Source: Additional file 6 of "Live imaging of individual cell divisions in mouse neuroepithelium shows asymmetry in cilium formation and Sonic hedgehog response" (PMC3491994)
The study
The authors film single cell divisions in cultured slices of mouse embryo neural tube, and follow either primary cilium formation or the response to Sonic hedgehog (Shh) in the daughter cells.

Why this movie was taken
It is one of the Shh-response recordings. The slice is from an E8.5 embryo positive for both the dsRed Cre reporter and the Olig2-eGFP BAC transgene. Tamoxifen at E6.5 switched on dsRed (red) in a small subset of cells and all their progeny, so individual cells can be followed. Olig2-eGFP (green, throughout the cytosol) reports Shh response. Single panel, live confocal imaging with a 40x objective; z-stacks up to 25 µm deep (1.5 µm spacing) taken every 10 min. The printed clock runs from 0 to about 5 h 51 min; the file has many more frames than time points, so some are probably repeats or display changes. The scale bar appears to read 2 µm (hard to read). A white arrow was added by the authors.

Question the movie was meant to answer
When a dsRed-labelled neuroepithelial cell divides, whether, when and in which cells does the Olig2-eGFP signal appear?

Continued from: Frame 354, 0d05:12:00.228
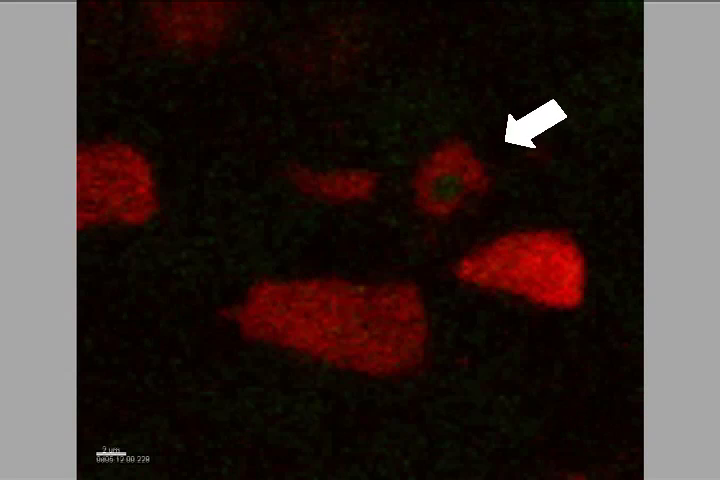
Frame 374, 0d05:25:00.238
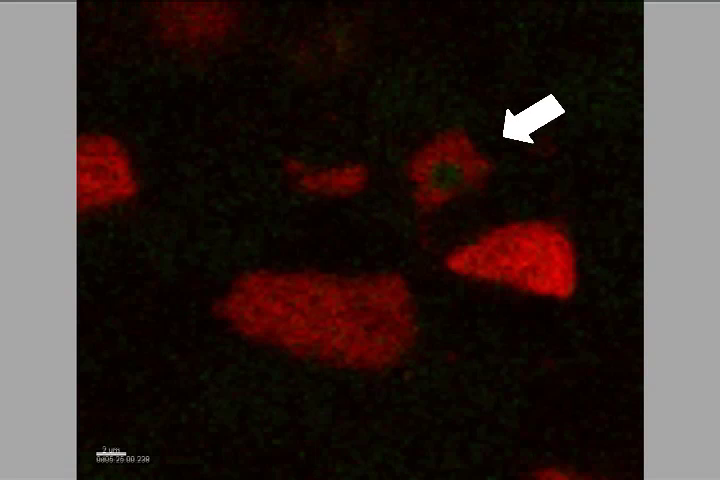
The small ring-bearing body has put its processes back out, or they have returned to the imaged depth. Its compact oval is angular again, with a point on the outer flank and a stub facing the broad progenitor. A faint dsRed-positive thread reappears below the stub but curves toward the tip of the curved partner, while the gap to the broad progenitor's shoulder holds no detectable dsRed. It may therefore be a different process, or the old one whose far end now lies elsewhere; it does not show that the former link to the broad progenitor survives.

The broad progenitor's cytoplasm has filled its former fine tip, leaving a blunt end, while the flattened neighbour shows a beaded tail again. The curved partner is a sharper wedge, with no furrow. The tissue has drifted by about 1 µm, which helps explain why the edge progenitor is more cut off and another labelled cell is entering the field.

The body's core is slightly wider and patchier. Its Olig2-eGFP remains close to the high level reached at 4 h 46 min and has not spread through the labelled cytoplasm. A Shh response by that cell remains unproven.

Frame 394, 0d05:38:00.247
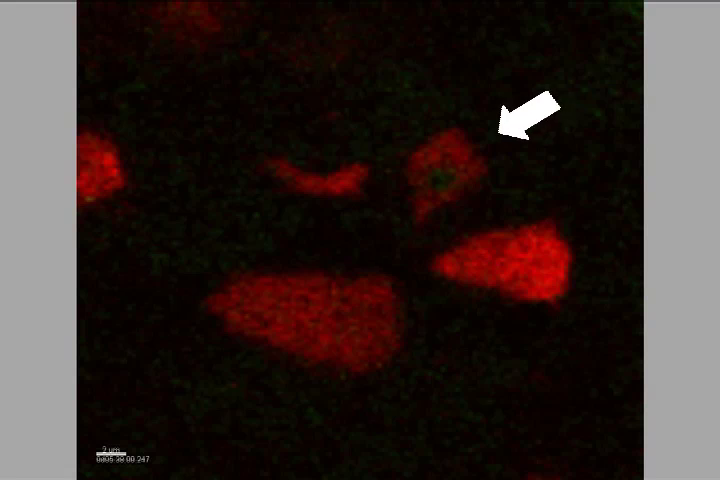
The small ring-bearing body has gathered its lower stub into a clear tapered tail, giving it a teardrop shape, while the point on its outer flank has blunted. The faint dsRed-positive thread below it is no longer detectable, and the gap to the broad progenitor is as dark as unlabelled tissue. The tail still points into the gap between the broad progenitor and its curved partner, so the thread's far attachment remains unresolved. Separation is possible, but a process leaving the imaged depth would look the same.

The flattened neighbour's beaded tail is now one smooth, curved process, lengthening its profile to about 7 µm. This suggests the beads were parts of a continuous thin extension, although a small depth change could also reveal it. The curved partner has stretched slightly toward the broad progenitor, without a furrow.

The body's dsRed-poor core has shrunk to about 1.5 µm, and its Olig2-eGFP is weaker and still confined there. The labelled cytoplasm shows no rise in reporter. That does not rule out signalling: in chick neural explants, 12 h of high Shh induced Olig2 (PMC2879390), so cells that began responding during this recording might not yet show it. Neither division nor a Shh response in the labelled cells is established.

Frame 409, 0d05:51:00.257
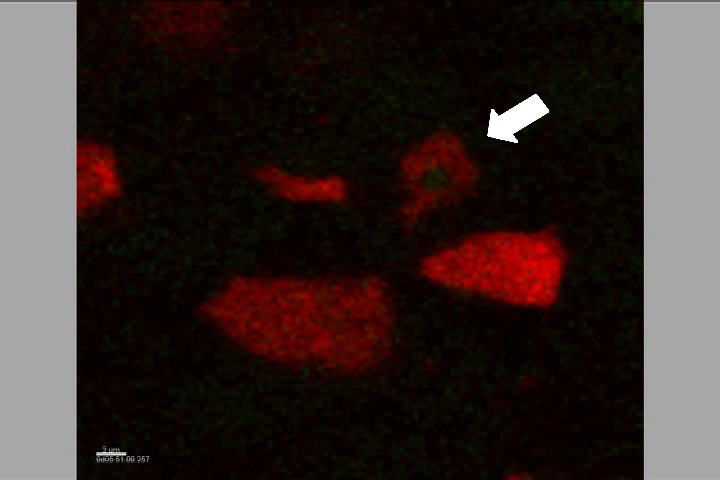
The small ring-bearing body keeps its tail and stays a deformable cell or swelling to the end of the recording. Its tail has narrowed into a slightly bent process about 2 µm long, still pointing into the gap between the broad progenitor and its curved partner, with no thread detectable beyond it. Its far attachment therefore stays unknown.

The dsRed-poor core has widened again to about 2 µm, so its shrinkage at 5 h 38 min was not a lasting collapse. Its Olig2-eGFP remains about four times background, down from the peak around 4 h 46 min, and has not spread into the dsRed-positive cytoplasm. Because an eGFP patch lay here before the dsRed ring appeared, an unlabelled eGFP-positive process enclosed by the ring is my best guess.

The curved partner is a smoother, plumper wedge, and the flattened neighbour has straightened and shortened by about half a micrometre, both probably reshaping or shifting slightly in depth.

Over nearly six hours, I could identify no furrow, paired daughters or cell-filling reporter. These views cannot show when Olig2-eGFP appears after division, though events outside the displayed depth or between time points could have been missed.

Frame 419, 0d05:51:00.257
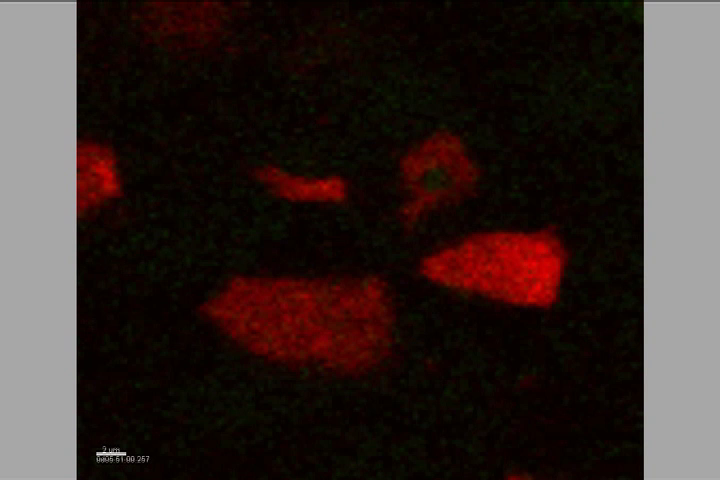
The slice has not advanced. The clock still reads 5 h 51 min, and every dsRed-positive cell and the small ring-bearing body, with its bent tail and enclosed core, are unchanged. Only the authors' arrow has gone. This is the final time point held on display, so the weak Olig2-eGFP-like signal in the core gains no independent support.

The arrow shows that the authors considered this body important, but not whether they read it as a daughter cell or its core as a Shh response. If it is a daughter, it may have been born before the recording or outside the imaged depth, since I saw no furrow. A cell that had switched on Olig2 strongly should carry cytosolic eGFP throughout its dsRed-positive cytoplasm. Here the signal stays in the core, so a weak or late response remains possible but is not demonstrated.

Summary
Neural tube progenitors respond to Shh through the primary cilium. In other work, sufficient signalling activates Olig2, which eGFP reports after a delay. At time zero, sparse dsRed-positive progenitors showed no clear eGFP, while weak eGFP marked tissue at the field's edge and then faded there over the first two hours. Over nearly six hours the labelled cells reshaped and shifted. A broad progenitor and its curved partner touched at first, then were separated by a gap from about 1 h 44 min. From 39 min a small Olig2-eGFP patch stood out in dsRed-negative tissue beyond the broad progenitor's strand. Between 1 h 18 min and 2 h 10 min the strand gave way to a small dsRed-positive body, joined to the progenitor by a neck and enclosing a dsRed-poor core at the patch's position. The link thinned after 2 h 23 min, stayed faintly traceable until about 4 h 46 min, and was no longer seen to reach the broad progenitor after that. The thread at 5 h 25 min curved toward the curved partner. The core's eGFP rose modestly, from on average about 12 units above background before 3 h 15 min to about 20 at 4 h 46 min-5 h 25 min, then fell back to about 15. It never filled the labelled cytoplasm. I saw no rounding followed by a furrow.

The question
The movie answers this only partly, and weakly. I could not identify a division or a proven pair of daughters, so the delay from division to reporter cannot be measured. Only the arrowed body contains an Olig2-eGFP signal, several times background at most time points from 1 h 44 min to the end. An eGFP patch was already at that place before the dsRed ring appeared, so the signal cannot be taken as newly switched on in this body. The cytoplasm of the body, the broad progenitor and the curved partner all stay at background. If the body and one of these are sisters and the core belongs to the body, that would suggest unequal responses, but the frames establish neither their kinship nor a cell-filling response. In chick explants, 12 h of high Shh induced Olig2 (PMC2879390), so the lack of reporter elsewhere within six hours does not exclude signalling.

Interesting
1. The eGFP-positive core persists for about four hours and its signal precedes the dsRed ring by about an hour. It is probably an unlabelled, Shh-responding process that labelled cytoplasm surrounds, or a small slice of nucleus containing eGFP but little dsRed. An empty vacuole does not fit, and dsRed bleed-through is unlikely because the brightest dsRed cell shows no extra eGFP. I am confident it is real, moderately confident that patch and core are the same structure. Full z-stacks with membrane and nuclear markers, plus anti-GFP and Olig2 staining, would distinguish these.

2. The link to the broad progenitor weakens over about two and a half hours, with brief recoveries, before it is lost from view. It could be a thin epithelial process being drawn out, a long-lived intercellular bridge, or a process leaving the imaged depth. I am moderately confident that a connection exists up to about 4 h 33 min. Midbody and membrane markers would identify it, and photobleaching dsRed in one cell would test whether cytoplasm is shared.

3. The curved partner becomes brighter in dsRed than the broad progenitor, from about 1.2-fold at the start to 1.5-fold by 26 min and 1.6-1.8-fold from 1 h 44 min on. This could reflect cytoplasmic concentration, expression or simply depth. My confidence in a biological difference is low. Volumetric imaging normalised to a second ubiquitous fluorophore would test it.

